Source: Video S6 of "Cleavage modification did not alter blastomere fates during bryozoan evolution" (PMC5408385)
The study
The authors film living embryos of the marine bryozoan Membranipora membranacea from the 2-cell stage for about 24 h, trace individual cells by hand, and compare their origins and fates with those in animals with spiral cleavage.

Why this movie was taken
It follows one traced cell, named 4aA1 (A quadrant), in the untreated wild-type embryo wt1, recorded from the animal pole at 15 °C. It is unstained differential interference contrast (grey); there is no fluorescent marker. The yellow dashed circle, added afterwards, marks the tracked cell. The clip was exported with MaMuT's "Extract track stack", and the circle stays at the same place in the frame, so the view appears to follow the cell: movement of the surroundings may reflect the view following the cell. Single panel. The original recording took a stack of 40–60 optical slices every 40 s; the interval in this clip, its start time and its scale are not stated. The last frame is almost black.

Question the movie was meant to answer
What happens to the position of the circled cell relative to the rest of the embryo over the recording?

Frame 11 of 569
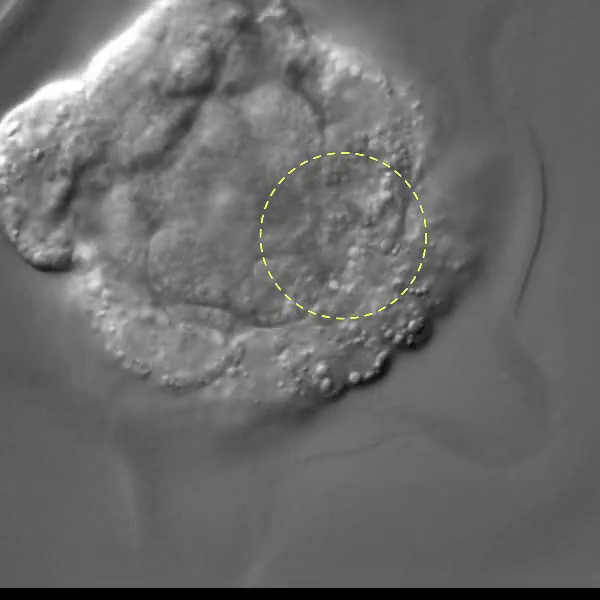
A Membranipora embryo is a small set of cells with stereotyped divisions, so each cell can be named by its ancestry: four quadrants (A–D) give off successive tiers, and 4aA1 descends from the A-quadrant member of the fourth. In this species, other work shows that outer cells make an epithelium, including the ciliated band of the future cyphonautes larva, while vegetal cells move inside to supply gut and mesoderm. A cell's fate therefore depends on both lineage and where it ends up. Following 4aA1 tests whether it stays among its neighbours or moves through the embryo.

The embryo is already well past early cleavage and has an inside and an outside. A rim of cells packed with refractile granules, probably yolk or lipid, encloses smoother, rounded cells whose curved borders and separating clefts show in this optical section. The tracked cell lies off-centre, where the inner mass meets the granular outer layer; in the authors' quadrant-coloured recording of this same embryo, that outer layer is B-quadrant tissue and D-quadrant cells lie on the far side. The outline of 4aA1 cannot be separated from its neighbours, and the circle is larger than any boundary I can assign to it. The faint curved line outside is probably a fold in the egg envelope, whose rim lies beyond this view. One frame cannot show whether 4aA1 is moving, and because the view follows it, displacement must be judged against the rim and inner cells.

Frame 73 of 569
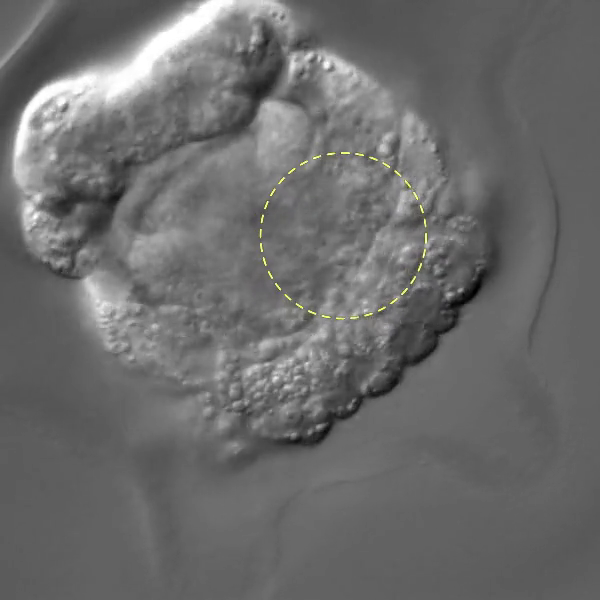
The tracked cell seems to be shifting slightly inward while the embryo around it keeps its layered plan. Measured against the envelope and the granular rim, which drift together as the view follows the cell, 4aA1 has moved a short way from the nearest outer edge toward the inner mass. Its circle now takes in more smooth cytoplasm and fewer refractile granules. The shift is gradual and could be early internalization, but the view may also have followed the cell to another depth, and its outline is still unresolved.

The outer layer becomes better defined. Near 4aA1 its edge grows into a row of small rounded bulges, probably the outer ends of separate cells. On the opposite side, thick cells come to form a nearly continuous slab, set off from the inner mass by a sharper cleft. The inner cells' borders remain only partly visible, and I can follow no division with confidence. Rearrangement of the layers or a change of optical section could explain these differences.

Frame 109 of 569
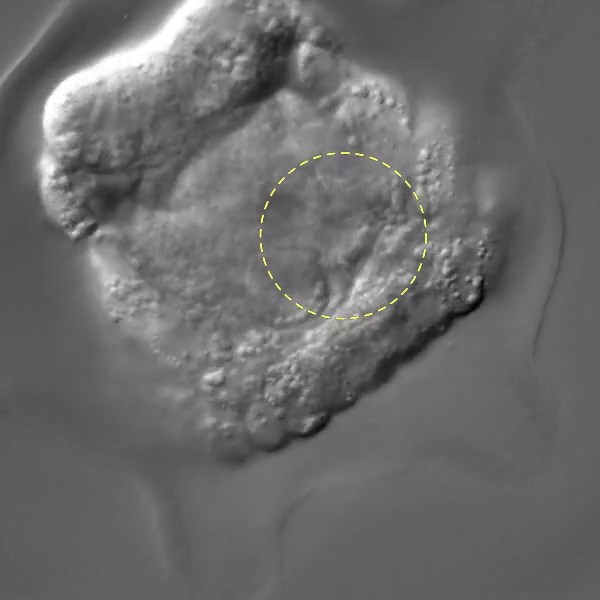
The outer layer is behaving more like a cohesive sheet. Beside 4aA1, the row of bulging cell ends flattens progressively into an almost straight edge, leaving a few bulges at one end. The cells there are probably pressing together and tightening their contacts, perhaps after rounding for division, though a different optical section could also hide the bulges. Opposite, the thick slab first shows rounded lobes along its inner face, then a smoother one, while a cleft persists at its corner beside the inner mass. Lobes that come and go fit cells rounding and respreading, but I cannot confirm any division.

A clearer oblique boundary now runs through the circle between the granular outer layer and smoother inner cytoplasm, and a curved cell border appears beside it. 4aA1 keeps about the same distance from the nearest outer edge, so the inward shift suggested earlier has not clearly continued. The cell still lies at this interface, its outline unresolved, so internalization remains unproven.

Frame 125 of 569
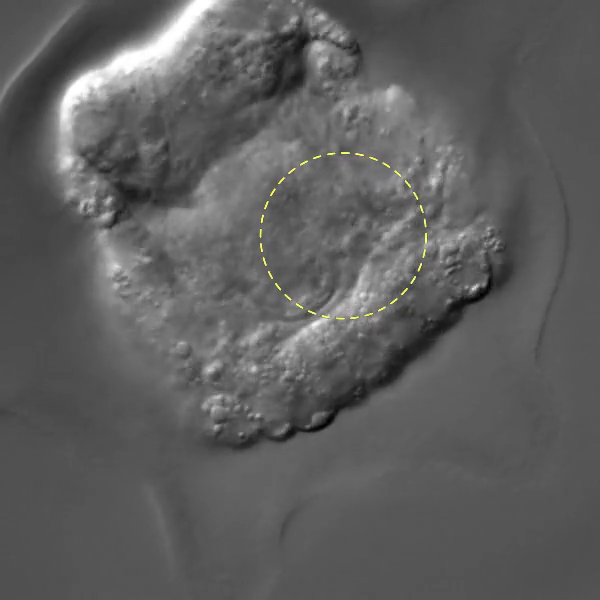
The outer layer is separating more clearly from the inner mass on 4aA1's side, as it already had on the opposite side. The oblique boundary through the circle lengthens into a nearly continuous line, with granular cells outside and smoother cytoplasm inside. The curved border beside it dwindles to a short arc, so that inner cell has probably changed shape or slipped out of the plane. This boundary probably marks the basal face of a forming epithelium.

In the opposite slab, the cleft at one corner gives way early to a border running across the layer. The switch comes within a single frame, when texture changes across the whole section, so a new optical plane brought the border in rather than a cell dividing; it may separate neighbouring columnar cells. Granular cells beside it gather into a compact knob.

4aA1 keeps its place: it stays about as far from its nearest outer edge, and the slab opposite comes only slightly closer. No inward migration is established here.

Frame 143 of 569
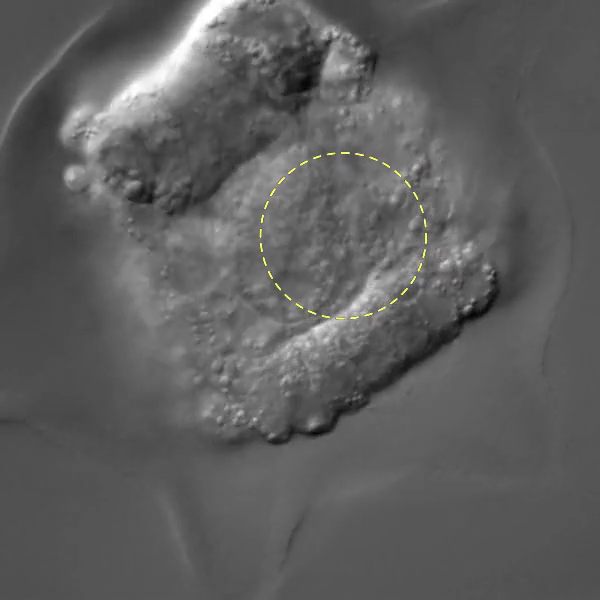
The thick slab opposite 4aA1 is remodelling at its free corner. The outer surface there first draws into a point, then rounds into a smooth bulge that lasts through several frames, while a granule-lined border behind it sharpens and appears to set off a corner cell. The bulge could be a cell rounding for division or pushing outward under cortical tension. At the end, a granular lobe and a small smooth sphere project from the corner instead, perhaps blebs or small cells. That switch is abrupt and the border fades with it, so a new optical plane may contribute, and I see no cleavage. The border therefore does not persist as I suggested earlier.

On 4aA1's side, the granular sheet keeps its straight edge and its inner boundary now lies nearer the circle's margin, leaving mostly inner-mass cytoplasm within. With the distance to the outer edge little changed, the sheet has probably thinned slightly; this is not clear evidence that 4aA1 moved inward.

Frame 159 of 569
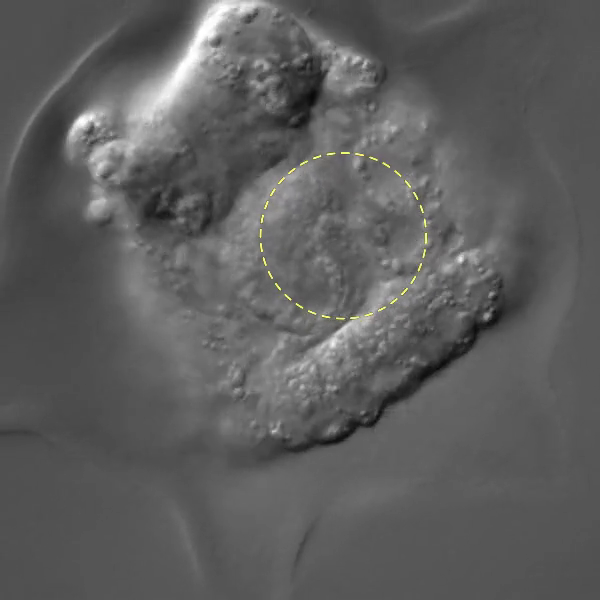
The tracked cell now moves modestly inward. The straight granular sheet beside 4aA1 drifts outward from it, and its inner face slips to the circle's margin, while the opposite slab draws closer. In the authors' whole-embryo recording of this animal, the slab and the sheet keep the same separation over these frames while 4aA1 loses a few per cent of that distance to the slab and gains it from the sheet. The cell is therefore being displaced between two layers that stay put, rather than the inner mass being packed more tightly or the sheet thinning. The inner mass's border against the slab becomes rounded. A granule-lined arc appears inside the circle late on, perhaps a cell border, but it does not clearly outline 4aA1.

At the slab's free corner, the granular lobe rounds up into a sharply defined sphere, and other small round bodies appear beside it by the end. These are probably rounded cells or blebs. The small smooth sphere fades and returns, so focus contributes, and no cleavage is visible. The sheet's last bulges also flatten in this section, fitting firmer cohesion between its cells.

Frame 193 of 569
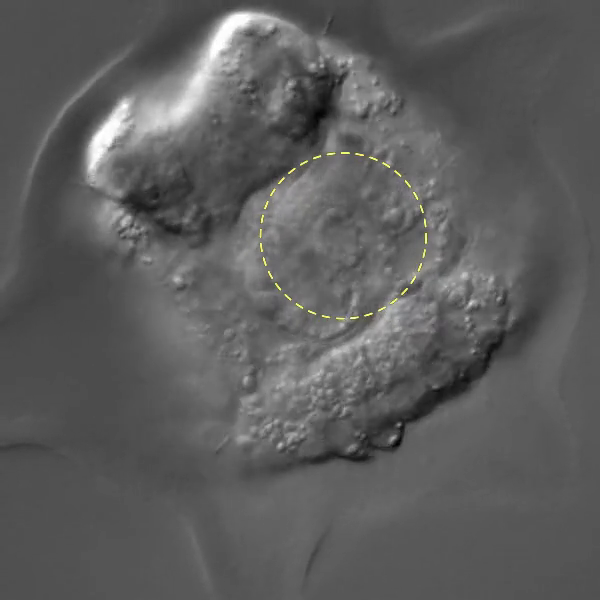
4aA1 moves farther from the sheet toward the slab. In the authors' whole-embryo recording of this animal, it goes from about two-thirds to three-fifths of the way from slab to sheet, while those two layers scarcely separate, and it draws level with a B-quadrant inner cell that had lain deeper than it. Exchanging positions with a neighbour is more than being carried along with the inner mass, though that recording cannot say whether 4aA1 crawls or is pushed. The inner mass gains a smoother, rounder border, but the cell's own outline remains unclear.

The thick slab reorganizes its outer surface. The round bodies at its free corner stop standing out in this section within the first half of the interval, giving way to one granular lobe with a sharp crest. The whole-embryo recording still shows a rounded knob at that corner, so the bodies have left the optical plane rather than disappeared; a rounded cell or cell end fits better than a passing bleb. The outer face between the two ends hollows, as cells at the ends bulge and those between stay low, perhaps through uneven cortical tension. An angular border reappears behind the corner, best explained as the junction of a corner cell; I see no cleavage.

Small bulges show again along the sheet, which never became fully smooth at other depths. By the end, fine hair-like projections stand at the embryo's edge, possibly cilia; no beating is resolved.

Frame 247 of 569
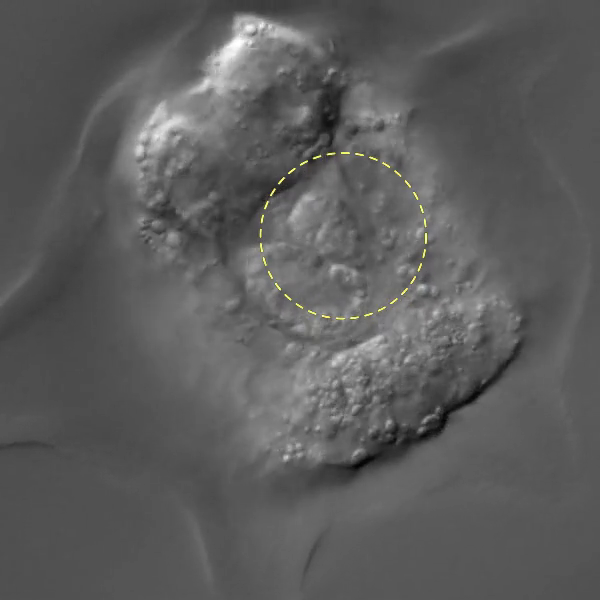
The mass around 4aA1 begins to resolve into separate cells, and the sheet draws slightly away from it. In this section the slab's interface cuts across the circle's margin, but in the authors' whole-embryo recording of this animal 4aA1 stays about as far from the slab as before, while the distance between slab and sheet grows by a few per cent. The cell has therefore paused relative to the slab, and the closer interface in this plane reflects the slab's shape at a new depth more than further inward movement; the envelope's changed contour also fits a new depth.

Within the circle, a wedge of borders gradually emerges, its tip against the slab, beside a rounded granular profile and a refractile cluster. These are probably tightly packed internal cells; which one is 4aA1 remains unclear, and no division is visible.

The slab's hollow becomes shallower as its outer face rounds up, and late on its smooth rim gives way to a granule-studded surface, partly through refocusing. The corner cell's angular border outlines a polygon, then fades. Small rounded profiles show again in the cluster beside that corner, where the whole-embryo recording has a projecting cell mass bearing fine bristles. Cells carrying cilia are a likely explanation.

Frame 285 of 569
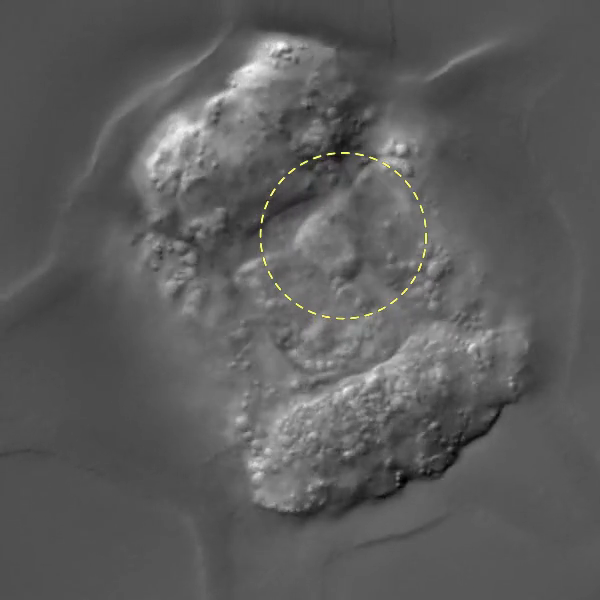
4aA1 moves toward the slab again, leaving the sheet behind. In the view that follows it, the granular sheet seems to withdraw and the slab's interface passes inside the circle's margin. The authors' whole-embryo recording of this animal shows both how: 4aA1 travels from a little under three-fifths to about half of the way from slab to sheet, and comes closer to the slab, while the slab-to-sheet distance itself grows by only about 4 per cent. A tracked C-quadrant inner cell does not approach the slab over the same frames, so 4aA1 is changing its place among the inner cells, not merely riding with them.

A more distinct internal compartment shows around it. The sheet's inner face becomes a smooth border along a cleft, and a rounded group of granule-bearing inner cells fills the space between sheet and circle. Granular cells also line both flanks, suggesting that the outer layer encloses the inner mass more completely, although a new depth could reveal the same ring.

Inside the circle, a rounded profile briefly stands out beside its granular neighbour in the wedge, then merges back. The wedge's tip later opens into an oblique border, leaving one smooth, rounded profile near the centre. That is a plausible candidate for 4aA1, but no division is visible. The slab's outer hollow fills until its rim is nearly even, probably as its cells pack together.

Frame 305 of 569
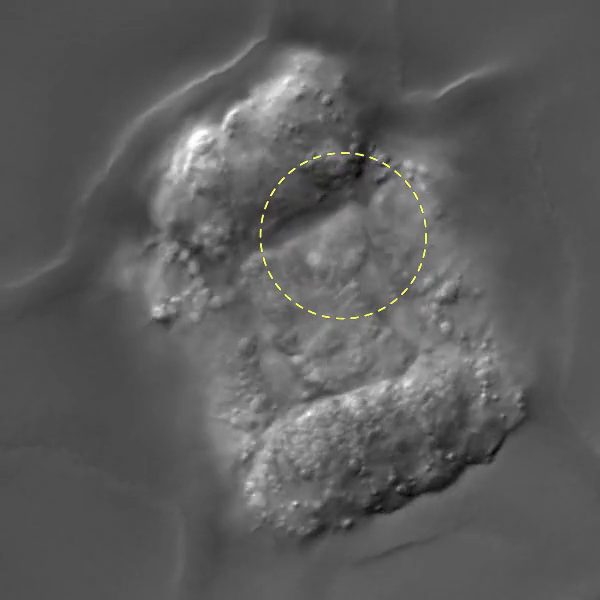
Cells inside the compartment are probably packing into a tighter, more polygonal arrangement. A straight border lengthens along one side of the smooth rounded profile near the circle's centre, and by the end this border and a deepening cleft against the slab frame a broad, angular cell. The rounded profile sits within those borders, so it may be a nucleus rather than the whole of 4aA1, as I suggested before. Its edge fades late and a small refractile spot remains, which could be a nucleolus or a granule; no division is visible.

Slab, sheet and envelope all shift by a similar modest amount, mostly late, so 4aA1 edges toward the slab and away from the sheet rather than the tissues separating. The slab's outer face divides into rounded bulges, probably individual cell ends, while the sheet's inner face becomes domed. Changing sharpness in the granular flank suggests a depth change too. Fine projections briefly show on that flank, possibly cilia.

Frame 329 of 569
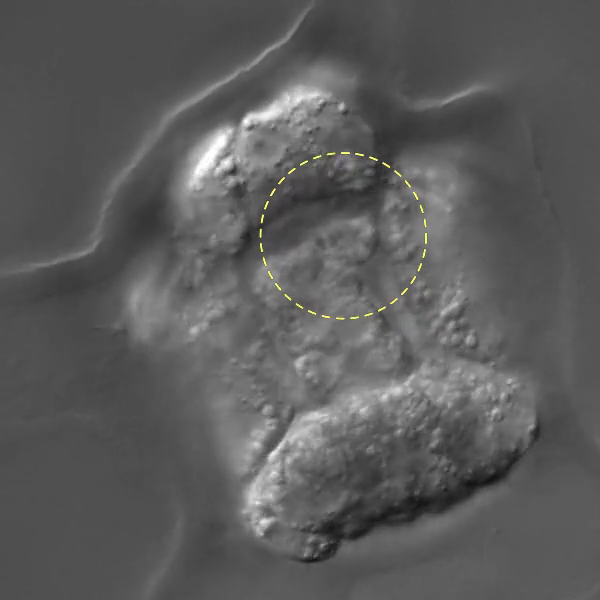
The slab beside 4aA1 is resolving into separate epithelial cells. A granule-lined cleft divides its outer face into two lobes, and a round, smooth patch that persists in one of them is probably a nucleus. The slab's outer face comes nearer 4aA1 while its granular inner edge hardly moves, so the layer narrows in this section, through cell rearrangement or a deeper plane. Softening of the granular corner, where a fine projection appears briefly, favours some depth change.

Inside the circle, the rounded profile first sharpens beneath the straight border, then becomes granular and lobed as the spot fades. This may be a cell's cytoplasm coming into view, which weakens my suggestion that it was a nucleus; I see no division. A broad smooth band now lies between it and the slab, crossed late by a second border, perhaps another thin cell or an opening space.

The opposite sheet gains a smooth, rounded end and a clearer cleft from the flank, and its inner face keeps nearly the same distance. Against its neighbours, however, 4aA1 is still shifting: in the authors' whole-embryo recording of this animal it slips past the B-quadrant inner cell it had drawn level with and now lies on the midline side of it. In that recording the egg envelope, round until now, also begins to dent and fold.

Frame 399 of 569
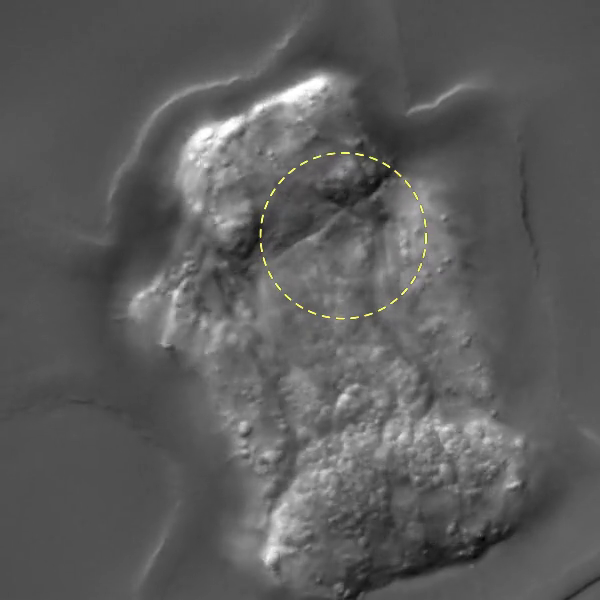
The embryo is lengthening between slab and sheet, leaving 4aA1 deep inside near the slab. In the authors' whole-embryo recording of this animal, which is merged across depths, the slab-to-sheet distance grows by about a tenth over these frames while 4aA1 stays as far from the slab as before. Its growing separation from the sheet is therefore stretching of the tissue between, not further migration. A C-quadrant inner cell now draws nearer the slab as well, so inner cells are still rearranging.

The egg envelope folds and shrinks around the embryo, and its contour close to the slab changes for that reason as well as through any new depth. It is thus a poor fixed landmark from here on. The round envelope had held the embryo loosely; whether its collapse helps the embryo stretch, or merely accompanies it, cannot be told.

Inside the circle, the arched border over the granular profile peaks, blurs, then becomes a sharp, straight oblique line with smooth cytoplasm beneath. Two long borders run from there toward the sheet, alongside a column of inner cells. 4aA1 itself remains unresolved, and I see no division. The sheet's smooth inner face turns coarsely granular and lobed, and rounded inner cells appear against it. The slab's cleft fades, returns and is lost as its outer face straightens, so it was weaker evidence for separate cells than I suggested.

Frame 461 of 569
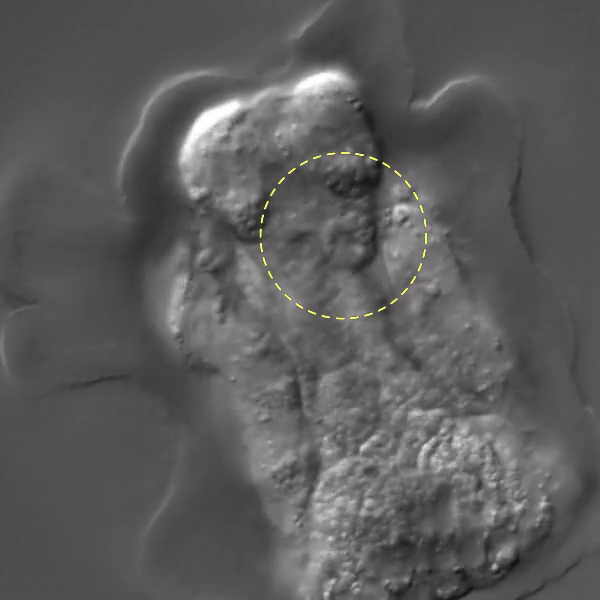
The embryo goes on lengthening and grows narrower, and 4aA1 keeps its place near the slab. The sheet retreats farther, and one flank changes from a granular corner to a slimmer, smoother strip lying nearer the embryo's axis. The authors' whole-embryo recording of this animal, merged across depths, shows the same: slab and sheet move about a tenth farther apart, so refocusing alone cannot explain it. Cells intercalating toward the midline or a contracting outer layer would both produce it. The folded envelope now lies close around the slab.

Around 4aA1, the straight border across the circle bends, breaks up and gives way to a stack of short transverse bands, perhaps folded membranes or thin cells seen edge-on. By the end these are replaced by a lobed, granular mass beneath the slab, with a cleft separating it from a smooth flank cell. The border's loss weakens any idea that tension was straightening it, and a changing depth could explain the sequence, since part of the change comes in a single frame. 4aA1 stays about as far from the slab's outer face, still unresolved, with no visible division.

The slab's outer face develops two smooth end bulges that persist for much of the interval, probably rounded cell ends flanking a shallow hollow, while a groove sets the slab off from the flank.

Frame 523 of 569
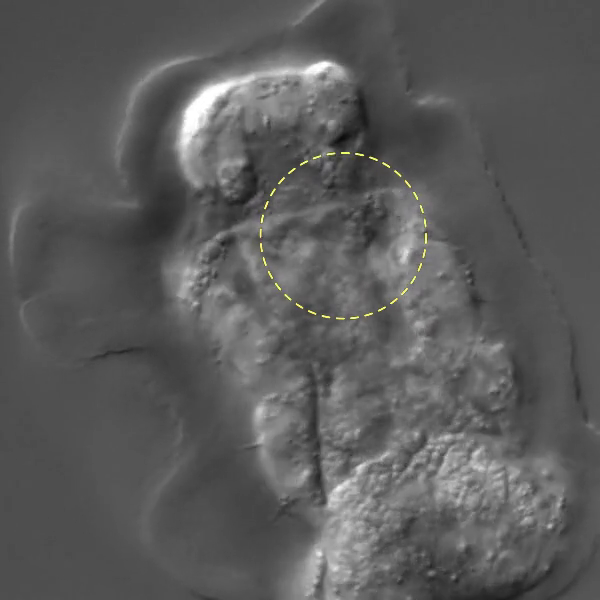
The slab stands off from the inner mass as a distinct cap, with 4aA1's marked position on the inner side. The granular mass beneath the slab breaks up early, replaced by thin, oblique folds. From about mid-interval these give way to one gently arched border, which lengthens until it runs from flank to flank across the circle, just on the slab side of its centre. This could be a basal surface or a stretched, thin cell layer.

The embryo lengthens more slowly, by a few per cent in the authors' whole-embryo recording of this animal, and 4aA1 keeps its distance from the slab, so it is still not migrating along the axis. The slab's underside hollows, its corner granules round into a compact knob, and its outer face loses its dip, fitting cells that bend into a cap. Opposite, the sheet's inner face becomes a cleaner dome, while a straight cleft sets off a rounded lobe of the flank, which may contain several cells. Fine projections beside it late on may be cilia. Several small jumps in sharpness show that refocusing contributes; 4aA1 remains internal and unresolved, with no visible division.

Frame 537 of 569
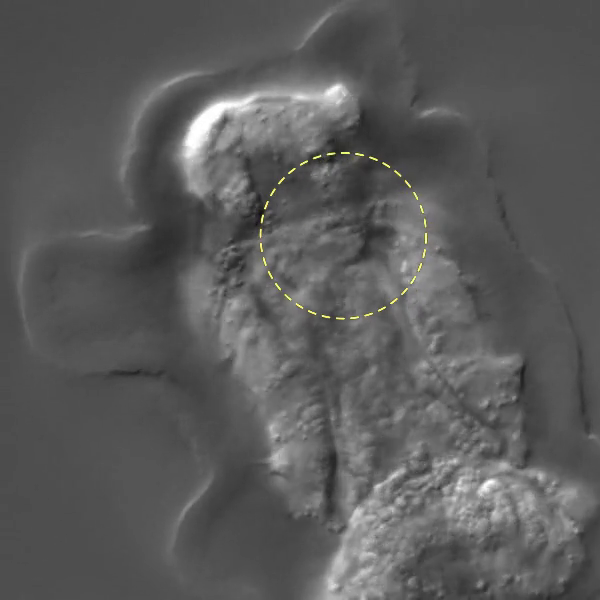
The embryo's lengthening nearly pauses, and the boundary between slab and inner mass persists near 4aA1 in a more folded form. The arched border across the circle breaks into short folds, and by mid-interval these frame an elongated, lens-shaped profile with a dark cleft at one end, which persists and turns more granular. It could be a flattened inner cell or a fold of the layer, but I cannot identify it as 4aA1, and no division is visible. Pieces of the arch stay at the same place throughout, so its broken look is better explained by the section grazing an uneven surface than by the boundary being lost.

The slab thins in this section as its outer face moves inward, and its smooth end bulge draws into a small granular corner, fitting cells flattening or contracting there, though refocusing contributes.

Slab and sheet shift together, mostly with the envelope, so their separation hardly changes. Toward the sheet, the flank lobe's rounded outline merges into a longer strip beside its cleft, and a second oblique cleft appears on the other flank, probably bounding the central column of inner cells.

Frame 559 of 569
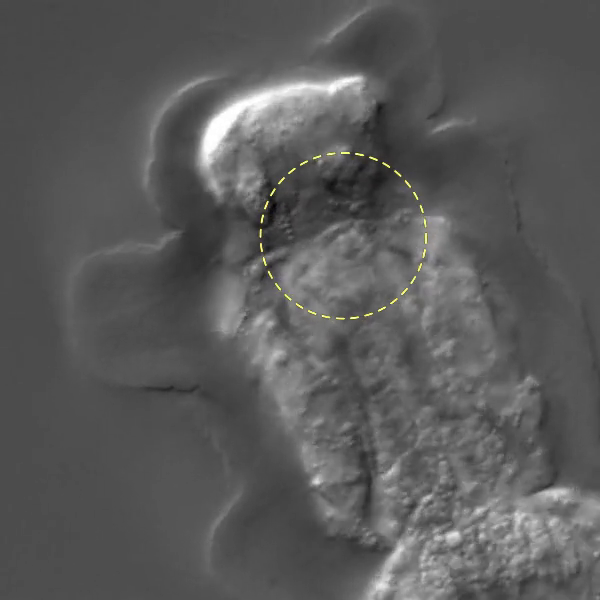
The embryo's lengthening resumes, and the boundary between slab and inner mass becomes cleaner. In the authors' whole-embryo recording of this animal, slab and sheet move about 5 per cent farther apart over these frames, while 4aA1 lies no farther from the slab than before. The inner mass is therefore not pulling away from the slab; the tissue is stretching on 4aA1's sheet side.

The short folds across the circle join into one arched line, then the lens-shaped profile merges into granular cytoplasm beneath it. By the end a clear border separates this domed mass from a darker, granule-dotted zone under the slab, perhaps a cleft or a recess lined by cells. Because the line sharpens alongside frame-to-frame jumps in the whole section, a shift of depth probably contributes. It supports a real surface between cap and inner mass, without showing that a gap is opening. The marked position of 4aA1 lies just on the dome's side, still unresolved, with no visible division.

The slab's outer face bows outward and its corner knob flattens. The sheet's now coarsely granular face suggests refocusing too. The central cleft persists, whereas the second oblique cleft fades, so it is weaker evidence for a bounded column than I suggested.

